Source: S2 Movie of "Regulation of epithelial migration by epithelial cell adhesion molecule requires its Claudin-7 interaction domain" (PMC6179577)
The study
The authors change the level of EpCAM, a glycoprotein on the surface of epithelial cells, in cultured Madin-Darby canine kidney (MDCK type II) cells, and test what this does to cell shape, signalling and movement of cell sheets.

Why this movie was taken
It is part of the basic gap-migration assay. Two stable lines are compared: MDCK cells expressing a scrambled control shRNA (ctrl sh) and MDCK cells depleted of EpCAM by shRNA 2 (Esh2). They were plated at confluent density in neighbouring wells of one culture insert; after 24 h the insert was removed, leaving a cell-free gap of nominally 500 µm between the sheets. Phase contrast, 10x objective, no fluorescent marker. The two sides appear to be the two lines, but no label says which is left or right. One frame every 10 min; first frame about 30 min after insert removal (called 0 h); 105 frames, so about 17 h. No scale bar.

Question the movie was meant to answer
How do the sheets of the two lines move after the insert is removed, and does their movement differ?

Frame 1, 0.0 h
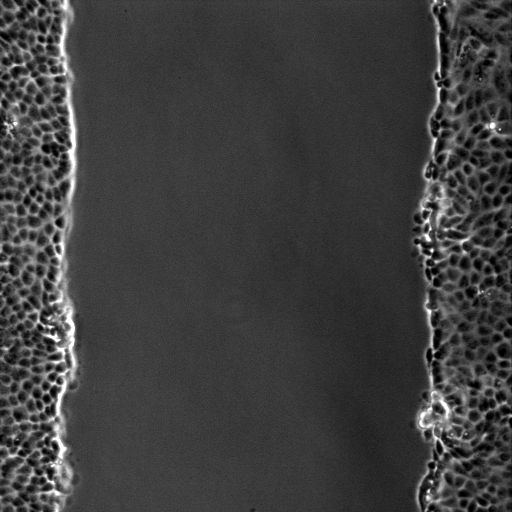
Two MDCK epithelial sheets face each other across bare substrate, about half an hour after losing the barrier that confined them. In such monolayers, cadherin junctions couple the neighbours' actomyosin, while integrin adhesions grip the substrate. From other work, a free edge normally prompts border cells to polarise, extend Rac-driven lamellipodia and pull on followers, with ERK activity and myosin contractility setting how far that pull spreads. EpCAM has been linked to both contractility and junctions in other epithelia, so the experiment asks whether depleting it changes how a sheet advances.

At this moment both sheets are intact and the gap is empty, with margins still nearly straight, as the insert wall moulded them. The left sheet is a dense cobblestone of small, fairly uniform cells; its bright rim probably reflects a thick, steep border, and only faint, thin fringes beyond it hint at early protrusions. In the right sheet, cells look larger and more varied, some elongated, and compact dark cells line the border, with a few clumps that may be damaged or piled-up cells. No leader-led fingers are visible. The sheets thus start from different packing, which could reflect EpCAM level or merely seeding density; the frame cannot say which line is which.

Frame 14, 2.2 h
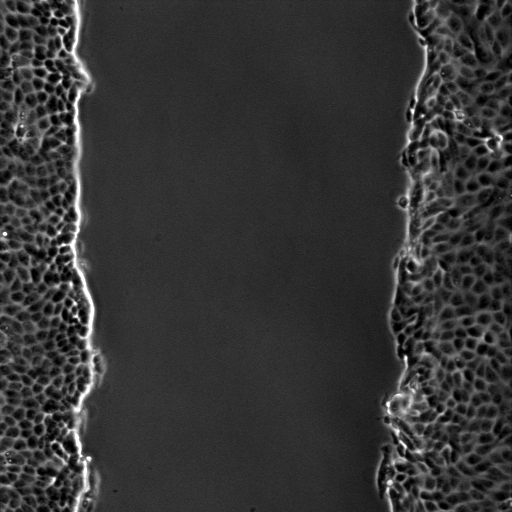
Both sheets have begun to migrate as connected layers, and the right one is faster. Its border has advanced roughly two cell widths, steadily over the interval, while the left has gained about one. Marked spots several rows back travel gapward with each margin, so followers are already moving, not just the border cells; this probably reflects traction at many cells, transmitted through intact junctions. Stage drift could skew the comparison but cannot explain both sides closing in.

The left margin advances locally. Two small bulges push out within the first hour, then merge into one broad, smooth arc, with only a small, thin lamella persisting beyond the bright rim. That smoothing suggests tension along the border, perhaps from an actomyosin cable, which often restrains protrusion in other epithelia, though its steep edge alone could produce the rim. On the right, the row of compact border cells is breaking up and some border cells lie elongated along the edge; no clear finger has formed. Line identity remains unknown.

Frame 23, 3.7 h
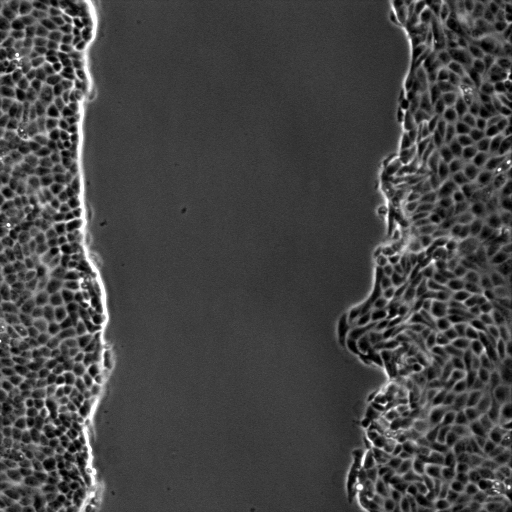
The right sheet now breaks its even front: a stretch of border that was only a slight bulge at 2.2 h has grown into a multicellular finger. Its tip advances about four cell widths, fairly steadily, while most of that margin gains about two. A dark, crescent-shaped cell caps the tip, and the cells behind are stretched toward it, so the group moves as a linked stream. This fits traction at the front transmitted through junctions, though followers may also be crawling or pushing; one capping cell is not proof of a leader. The clumped border beside the finger lags, perhaps because piled cells grip the substrate poorly, and its rounded mass has opened out.

The left sheet gains only about one cell width and stays smooth-edged. Its small lamella persists without leading a finger, which is consistent with border tension restraining protrusion. Cells behind its arc look somewhat larger and more elongated, suggesting they spread as the edge moves. The speed difference therefore holds, whichever line is which.

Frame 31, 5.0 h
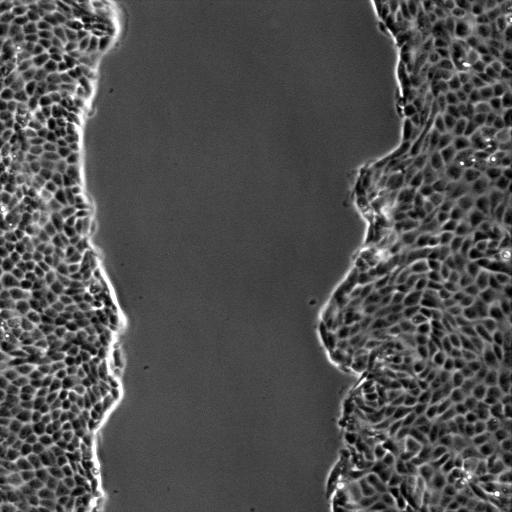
The right sheet now widens its finger rather than lengthening it. The tip gains under two cell widths, about half of that in the first half hour, then slows to roughly half that rate, while its upper shoulder advances more than two and fills in. Cells behind fan out in curved streams and look flatter, so followers are probably spreading toward the flank. The slowing could mean that border tension or limited cell supply now restrains the tip. The thin crescent cell still caps it. Below the finger, the clumped border also moves forward, and cells curl around the cleft.

A second bulge forms higher up, while the concave border just above it does not advance; long cells there point toward the bulge, which suggests they are being pulled.

The left sheet no longer stays smooth: three bulges gain between one and two cell widths while the border between them hardly moves. Border tension, if present, is therefore uneven or locally overcome. The small lamella sits in a notch between two bulges, so it still leads nothing. The right sheet remains faster on average, but the left's uppermost bulge, the fastest stretch there, now keeps pace with the finger tip.

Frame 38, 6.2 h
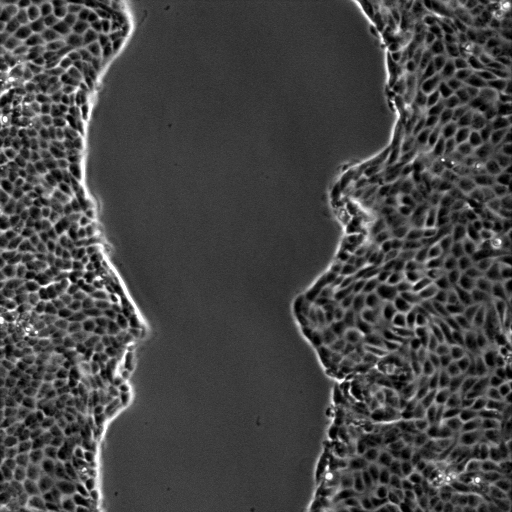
The right finger now gets moving again, and border beside it keeps pace. Its tip barely moves until about 5.3 h, then advances steadily, gaining a little over one cell width. The second bulge gains nearly one and a half despite its persistent clumped cells, and the cleft below the finger becomes shallower. Piled cells therefore do not always hold back the margin, which weakens my earlier suggestion about poor grip.

Behind the tip, cells that lay in long streams look rounder and more variably oriented, while the upper flank stays drawn out obliquely. Arriving followers may have relieved the stretch, so the finger would no longer depend on a strained file of cells; part of the sharper outline could be a focus shift.

On the left, the central bulge sharpens into a point and advances steadily by about one and a half cell widths, matching or slightly exceeding the right tip. The concave border above it hardly moves, so drive or restraint remains local. The lamella still sits in its notch, carried forward with the margin. The right remains faster on average.

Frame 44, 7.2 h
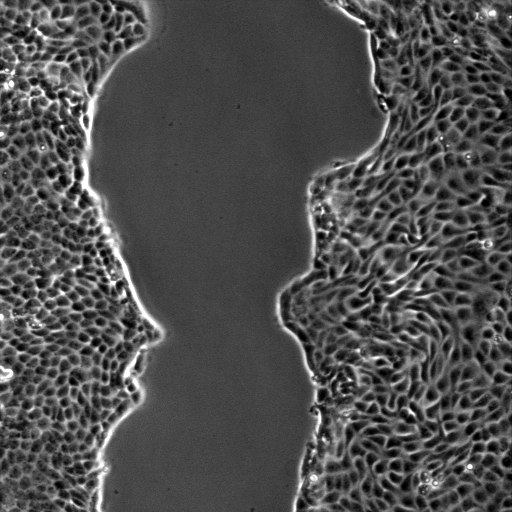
The right sheet is now deforming deep behind its front as it advances. Several rows behind the finger, cells that were fairly round at 6.2 h stretch progressively into long, curved files that bend around its base and turn toward the gap. Neighbouring groups are probably moving at different speeds or directions, so junctions shear and stretch the cells between them; a local swirl or crowding could look similar. My earlier idea that arriving followers had relieved the stretch now looks wrong, or at best brief.

The finger tip advances steadily by about one cell width and becomes blunter, while the border between it and the second bulge gains about two, flattening that stretch. The bright clump there shrinks as the margin advances, so its piled cells may be spreading into the layer, though shedding is possible.

On the left, the pointed bulge and the uppermost bulge match the tip's pace, but the concave and lowest borders barely move. Most cells behind stay compact and cobblestone-like, suggesting that less movement or strain reaches this sheet's interior.

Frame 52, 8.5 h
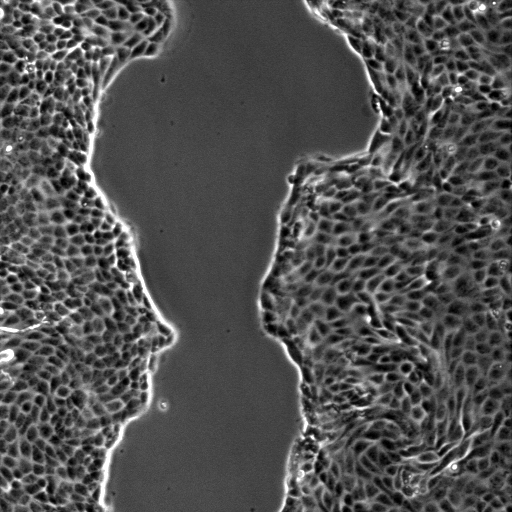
The right sheet now advances as one broad lobe instead of two separate bulges, while cells in its lower interior turn in a swirl. The border between the finger and the second bulge gains about two cell widths, while the finger tip gains little more than one, so the indentation nearly disappears. Behind it, the cells are most stretched near 7.8 h, then become rounder and form a more regular cobblestone, suggesting that neighbours now move at more similar speeds or have exchanged positions. Strain therefore looks transient rather than built up steadily.

Below the finger's base, cells circulate together as a swirl about eight cell widths across, at roughly one cell width per hour, and wind into a spiral of long, curved files. The lobe streams past on one side, so shear along its flank probably drives or feeds this rotation. Cells here move as fast as elsewhere but make little headway into the gap. The concave border above the lobe lags, sharpening the step.

On the left, the notch beside the pointed bulge fills in, and its small lamella is no longer distinct; it never led a finger. The uppermost bulge slightly outpaces the right tip, and long cells at its lower base suggest it is pulling on the lagging concave border. Strain does therefore reach a few rows into this sheet, at least locally.

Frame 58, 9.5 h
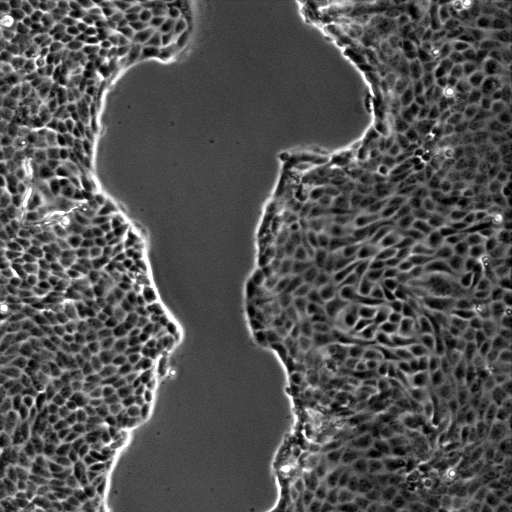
The right sheet's strain now moves to a new group of cells instead of simply easing. From about 8.7 to 9.2 h, cells well behind the lobe lengthen into curved streams around a patch of rounder cells, while the swirl lower in the sheet dissolves and its long files mostly give way to shorter cells. Gain in one place and loss in another argue against a focus shift alone and support transient strain; shear between groups moving at different speeds probably causes it. Meanwhile the lobe advances steadily and broadly by about one cell width, and the angular corner at its upper step rounds off.

On the left, the pointed bulge slows to less than half a cell width while its upper flank gains about three-quarters, blunting the point. Neighbours are catching up, perhaps as border tension restrains the sharply curved tip. The uppermost bulge still outpaces the right lobe, and the stretched cells at its base become less distinct as the concave border rounds and creeps forward. The left interior stays mostly cobblestone.

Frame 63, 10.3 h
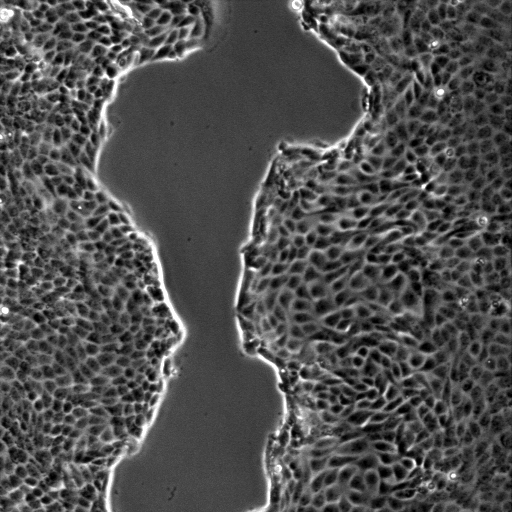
The right sheet's latest strain is relaxing while the cells keep moving as a group. The patch of rounder cells behind the lobe drifts gapward at roughly the margin's pace, but from about 9.8 h the curved cells enclosing it progressively shorten, and by 10.3 h most of the ring has merged into a more even cobblestone. Relative motion there has probably fallen, or neighbours have exchanged places. Oblique files remain above it, and curved cells stand out more below, where neighbours appear to circulate weakly in the opposite sense to the swirl at 8.5 h, so shear seems to be moving again. The lobe gains about two-thirds of a cell width.

On the left, the pointed bulge nearly stalls while both flanks gain more, which continues the blunting. The uppermost bulge is now the fastest border on either side, gaining well over one cell width. A broad, thin lamella fringes its tip and long, larger cells behind point along its advance, suggesting traction at the front. My remark that the small lamella never led a finger therefore cannot be generalised to this sheet. The narrowest gap is about three to four cell widths.

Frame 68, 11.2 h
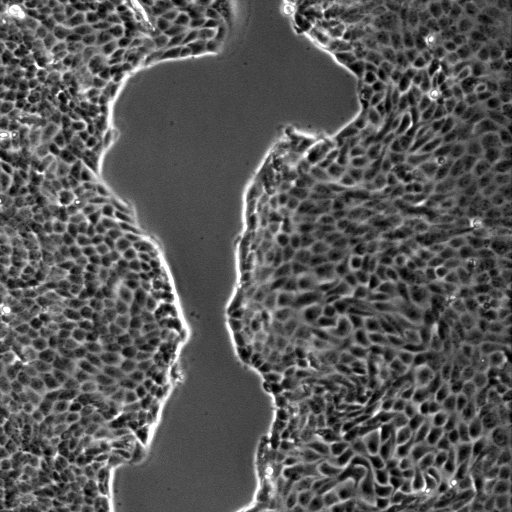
The right sheet starts to crowd its own front. Cells several rows behind the lobe now move gapward by more than one cell width while the lobe's border gains only a little over half, whereas border and interior kept together until about 9.5 h. The border has probably become harder to move than the cells feeding it, through tension along the rim or weak protrusion there.

Strain does not relax as I wrote at 10.3 h: it rebuilds and breaks up again. By 10.5 h cells around the patch behind the lobe form a distinct arc, many lying side by side like a palisade. From about 10.8 h the arc fragments and much of the patch becomes transversely stretched cells, while the oblique files above shorten. Large, contorted cells meanwhile become more prominent in the lower sheet. Cells behind the upper step lengthen obliquely as that step expands sideways by almost one cell width, so the lobe's growth is partly lateral.

On the left, the uppermost bulge remains fastest, its lamella persisting. The pointed bulge gains about half a cell width while its upper flank gains slightly more. Long cells converge on the lower notch, suggesting tension where moving and stalled border meet. The narrowest gap is now under three cell widths, still without contact.

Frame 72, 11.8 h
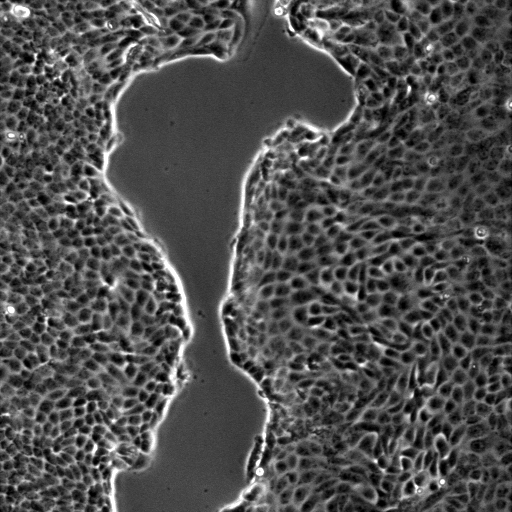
The right sheet keeps crowding toward a border that has nearly stopped, while strain behind its lobe eases again, though not everywhere. The lobe's front gains less than half a cell width, but cells several rows back move gapward by about three-quarters, so they are not simply being pulled; they probably crawl or are squeezed between neighbours. The transversely stretched cells become rounder and more regular, mostly by 11.5 h, but a wedge of distorted cells persists at their core and travels gapward faster than the margin. Lower down, the curved and contorted files shorten, while new obliquely or vertically stretched cells appear deeper, so strain keeps relocating.

The lobe's upper step still expands sideways into the recess by over half a cell width. The lowest right border gains more than the lobe, with compact dark cells protruding ahead of its rim.

On the left, the pointed bulge and the concave border gain only about a third of a cell width. The uppermost bulge still advances by about one, its lamella broadening until its thin edge lies close to the opposite sheet. About two cell widths separate the margins at the pointed bulge; no contact is visible.

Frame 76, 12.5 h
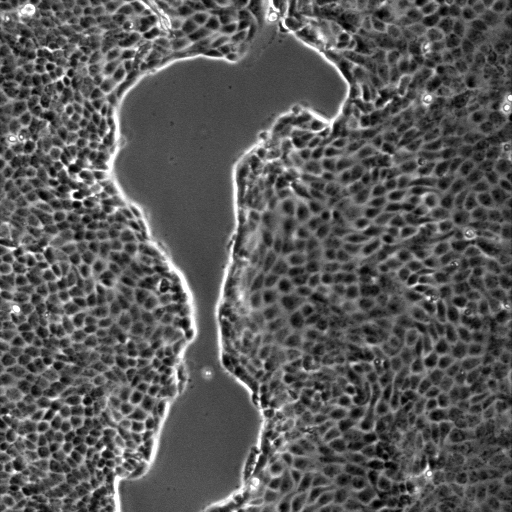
The right sheet keeps crowding its own border: cells behind the lobe stream gapward while most of its edge creeps. Cells in the interior shift about two-thirds to nearly one cell width, but the lobe's front gains less than half, with faster gains at its upper shoulder and lower corner. From about 12.0 h a bright, hazy band, in which outlines are lost, spreads just behind the rim. Cells there are probably compressed or thickened, perhaps because border tension restrains the edge, though focus could contribute.

Deeper in, the long transverse file shortens into lens-shaped and then rounder cells by 12.5 h, and the contorted cells lower down largely disappear, leaving vertical files in places. Strain thus eases widely without motion stopping, which favours cells falling into step or exchanging neighbours.

The left margin creeps about a third of a cell width, up to half along its concave stretch, and its interior stays cobblestone. The uppermost bulge's lamella now reaches across: from about 12.3 h its thin edge appears to abut the opposite border beside a rounded bright cell, the first likely contact between the sheets, although overlap cannot be told from adhesion. At the pointed bulge, under two cell widths remain.

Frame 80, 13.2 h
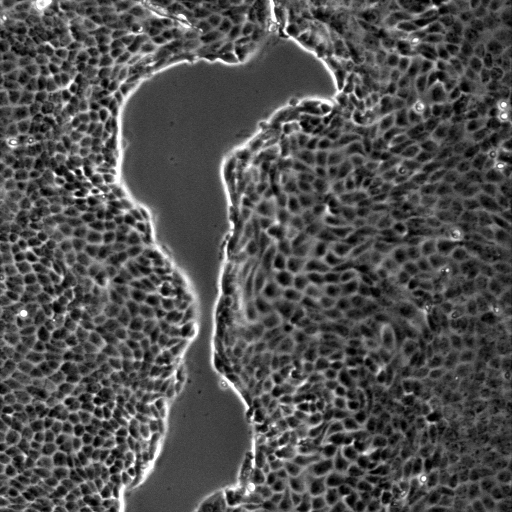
The right sheet keeps feeding cells toward a border that advances more slowly, and cells behind the lobe now show that squeeze in their shape. Where the hazy band lay, several rows become long and thin with their long axes parallel to the rim. This supports compression against a restrained edge over a focus effect alone, though shear along the margin could also align them. Particles on the interior still move up to one cell width gapward, while the lobe's front gains about half or less.

Its upper shoulder and lower corner advance nearly a full width. The sharp recess above the lobe closes steadily: both its sides converge and compact, distorted cells gather at its inner corner, perhaps drawn together by tension along the curved rim. Lower down, most vertical files give way to shorter, contorted cells.

The left margin again gains about half a width, its interior still cobblestone. Its upper lamella now seems to touch the opposite border, but a bright rim persists there, so joining is unproven. The narrowest gap at the pointed bulge is just over one cell width.

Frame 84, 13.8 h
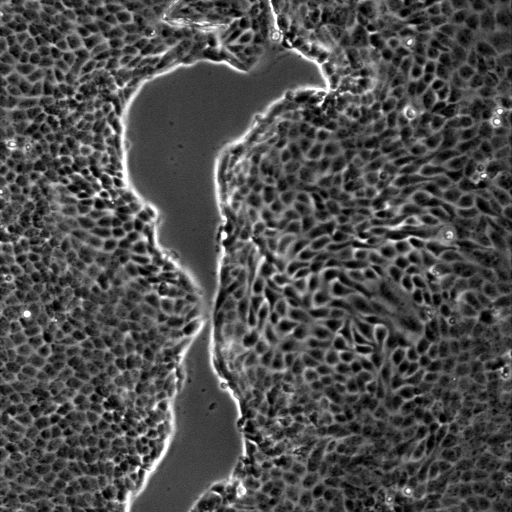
The right sheet keeps pushing cells toward its restrained border, but the squeeze behind the rim eases as distortion shifts inward. The thin cells parallel to the rim give way to fewer, shorter ones, while rounder cells several rows behind progressively become curved and lens-shaped, and the transverse files between cell groups lengthen. Neighbours have probably rearranged, relieving compression at the edge and leaving shear deeper in. Interior particles still outpace the lobe's front, which gains about half a cell width.

The recess above the lobe closes further: its apex moves gapward by almost one cell width as compact dark cells pack behind it, and the border linking it to the upper contact shortens from about six to five cell widths. That fits tension along its curved rim, though crowding from both sides would also do this.

At the left's pointed bulge both borders creep, and the left does somewhat more of the narrowing. About half a cell width remains, bridged by a pale haze but without clear contact. Behind the uppermost bulge's lamella, left cell bodies move up toward the bright rim of the right sheet, so the top of the gap is now closed by cells, although that rim persists and new junctions remain unproven.

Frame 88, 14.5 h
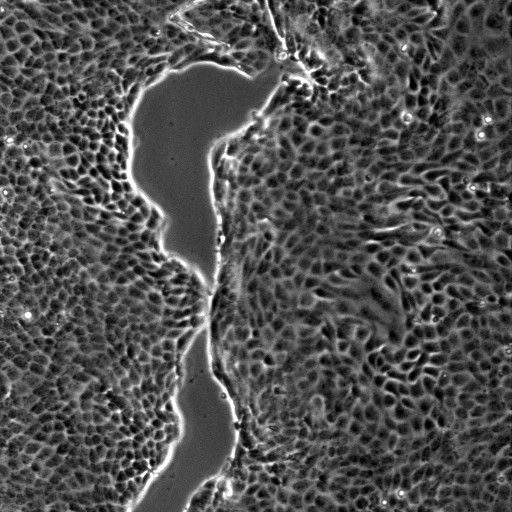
The two sheets now appear to meet at the left's pointed bulge; with the top already bridged by the uppermost bulge, this divides the bare area in two. From about 14.0 to 14.2 h the bright rims between the bulge and the right lobe give way to a grey bridge, which by 14.5 h extends along roughly two cell widths. Phase contrast cannot tell new junctions from overlapping lamellae.

The recess above the lobe closes fastest: its apex moves gapward by more than two cell widths, most of it after 14.2 h, when the converging walls fold together and bring the apex up to the site where the uppermost bulge met the right sheet. Bright and dark creases radiate from there among compact cells, as if the sheet were puckering. That favours contraction along the curved rim, probably actomyosin-driven, although crowding may add to it.

Right interior particles still outpace the lobe's front, yet most cells between the rim and the blurred wedge become rounder, so rearrangement keeps relieving strain. Transverse files and the wedge persist deeper. The left's freer stretches gain about a third to half a cell width, more than the lower part of the lobe's front, so the right no longer leads everywhere.

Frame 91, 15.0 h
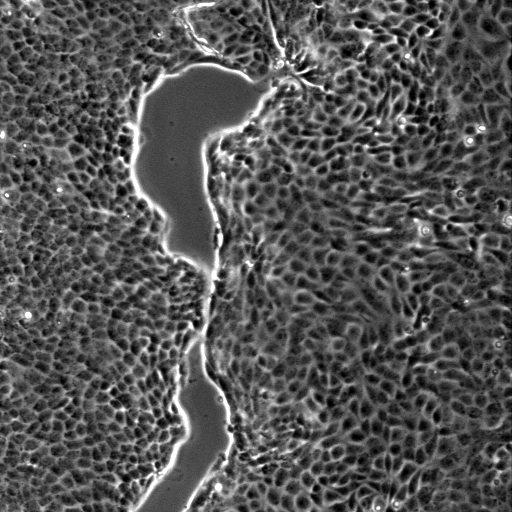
The two sheets are now meeting along a line rather than at a point. The contact at the pointed bulge lengthens from both ends, from about two to nearly four cell widths, as the adjacent margins converge. A bright seam persists along it, so a raised or overlapping border remains possible, and the grey bridge at 14.5 h is weaker evidence of joining than I implied. The seam hardly shifts sideways, so neither sheet is clearly displacing the other.

The recess above the lobe keeps closing, its apex moving gapward by nearly one cell width. Cells farther back progressively lengthen and curve around it, so the deformation extends several rows from the rim. That fits pulling by a contractile rim, though convergent flow could do the same.

Deeper in, the transverse files become less contorted and the blurred wedge less distinct, suggesting strain is easing, yet particles there still outpace most of the lobe's front. The left's freer concave stretches gain up to half a cell width, its interior still cobblestone.

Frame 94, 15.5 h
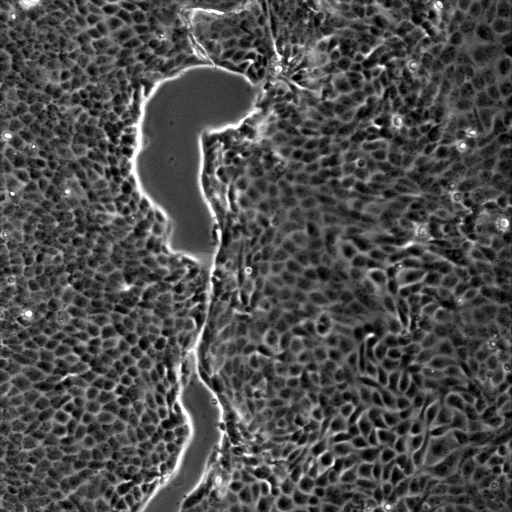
The two sheets keep closing along a line: their contact lengthens from about four to roughly five cell widths as margins converge at both ends. Its bright seam thins but persists, so edges may be flattening against each other; new junctions remain unproven. In the lower pocket the right border advances by over half a cell width and the left by much less, except at its lowest end, where both move; most of the lobe's free front gains only about a fifth.

The right sheet still feeds cells toward that restrained front. Interior particles move gapward by about a third of a cell width, and thin files parallel to the rim reappear behind it, suggesting renewed compression or shear. Deeper, the transverse files mostly break into shorter cells and the blurred wedge becomes cobblestone, while curved and vertical files build up in the lower sheet. Strain is therefore moving again, rather than simply easing as I suggested at 15.0 h.

The recess's apex moves gapward and becomes blunter, while creases still radiate behind it, so tension there probably persists.

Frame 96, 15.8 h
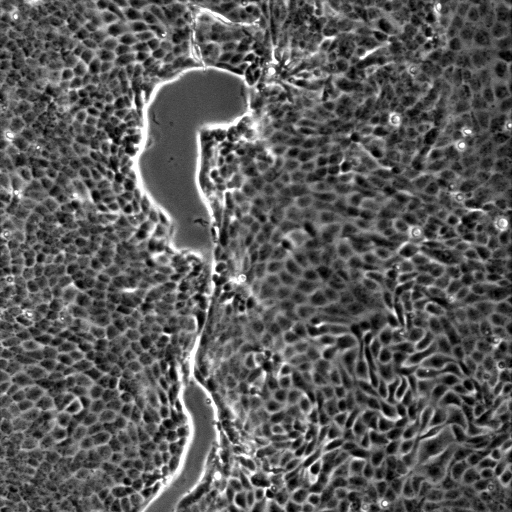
The recess above the lobe is now closing by filling in at its end: the apex moves gapward by over half a cell width and turns from a grey tip into a blunt wall. Compact dark cells appear at its upper corner, and creases still radiate behind. A thin fringe with a dark edge, seen at the apex by 15.7 h, may be a lamella, so crawling probably assists any rim contraction.

The contact lengthens mainly at its lower end, where the narrow fork closes by about one cell width. In the lower pocket the right still does most of the narrowing, with the left nearly still. In the upper pocket it is the left's free border that gains more, about a third of a cell width.

Interior particles still slightly outpace the lobe's front. Some thin files behind the rim give way to short, compact cells, and one group forms a rosette around a dark centre, perhaps from crowding or an extrusion. Deeper in the lower sheet, cells become longer and wavier, consistent with shear or compression building there. The left interior stays cobblestone.

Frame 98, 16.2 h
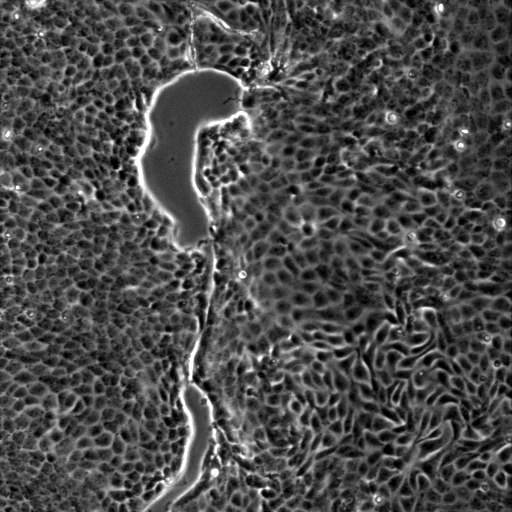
The recess above the lobe keeps filling at its blunt end, but more slowly: a compact dark cell moves into the apex, which gains about half a cell width. The rim below becomes a sharp bright hook, and a new crease runs back from the apex, as if the sheet were folding where its walls converge. Radiating creases and elongated cells nearby still suggest tension. The lamella I proposed at 15.8 h is weaker evidence of crawling, because similar dark filaments drift through this pocket.

The contact now lengthens mainly at its upper end, by about one cell width, though its bright seam persists. The right does most of the narrowing in the lower pocket again.

Interior particles and the lobe's front now both gain about a quarter of a cell width, so the speed mismatch has eased. Cells behind the lobe remain rounded, and the rosette becomes less distinct. Deeper in the lower sheet, cells become more hooked and whorled while oblique files nearer the gap shorten, probably because rotational shear is concentrating there. The left sheet barely changes.

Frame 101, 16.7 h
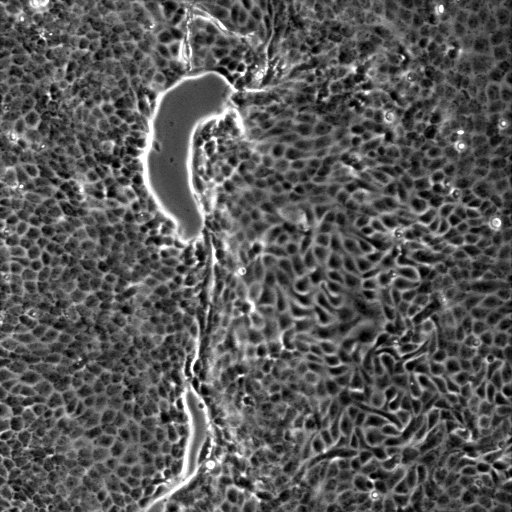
The upper pocket now closes from all sides, as the recess above the lobe shuts by drawing its walls together. Its blunt apex narrows to a point and moves gapward by most of a cell width, while the bright hook straightens into a ridge running back from it. This supports folding or apposition of the walls, probably under rim tension, although crowding remains possible. Farther down, the lobe's front and the left's bulged border each gain about a third of a cell width.

The lower pocket's tail pinches down to a bright seam about three cell widths long, mostly as the right border advances; again, junctions are unproven.

Strain rebuilds behind the lobe: from about 16.5 h, rounder cells progressively become long, curved and palisade-like, while lens-shaped cells just below shorten. Shear is thus not confined to the lower sheet, as I implied at 16.2 h. The rosette's dark centre shrinks beside a smooth, pale patch, perhaps a flattened cell or small dome; no extruded cell is visible. The left interior stays cobblestone.

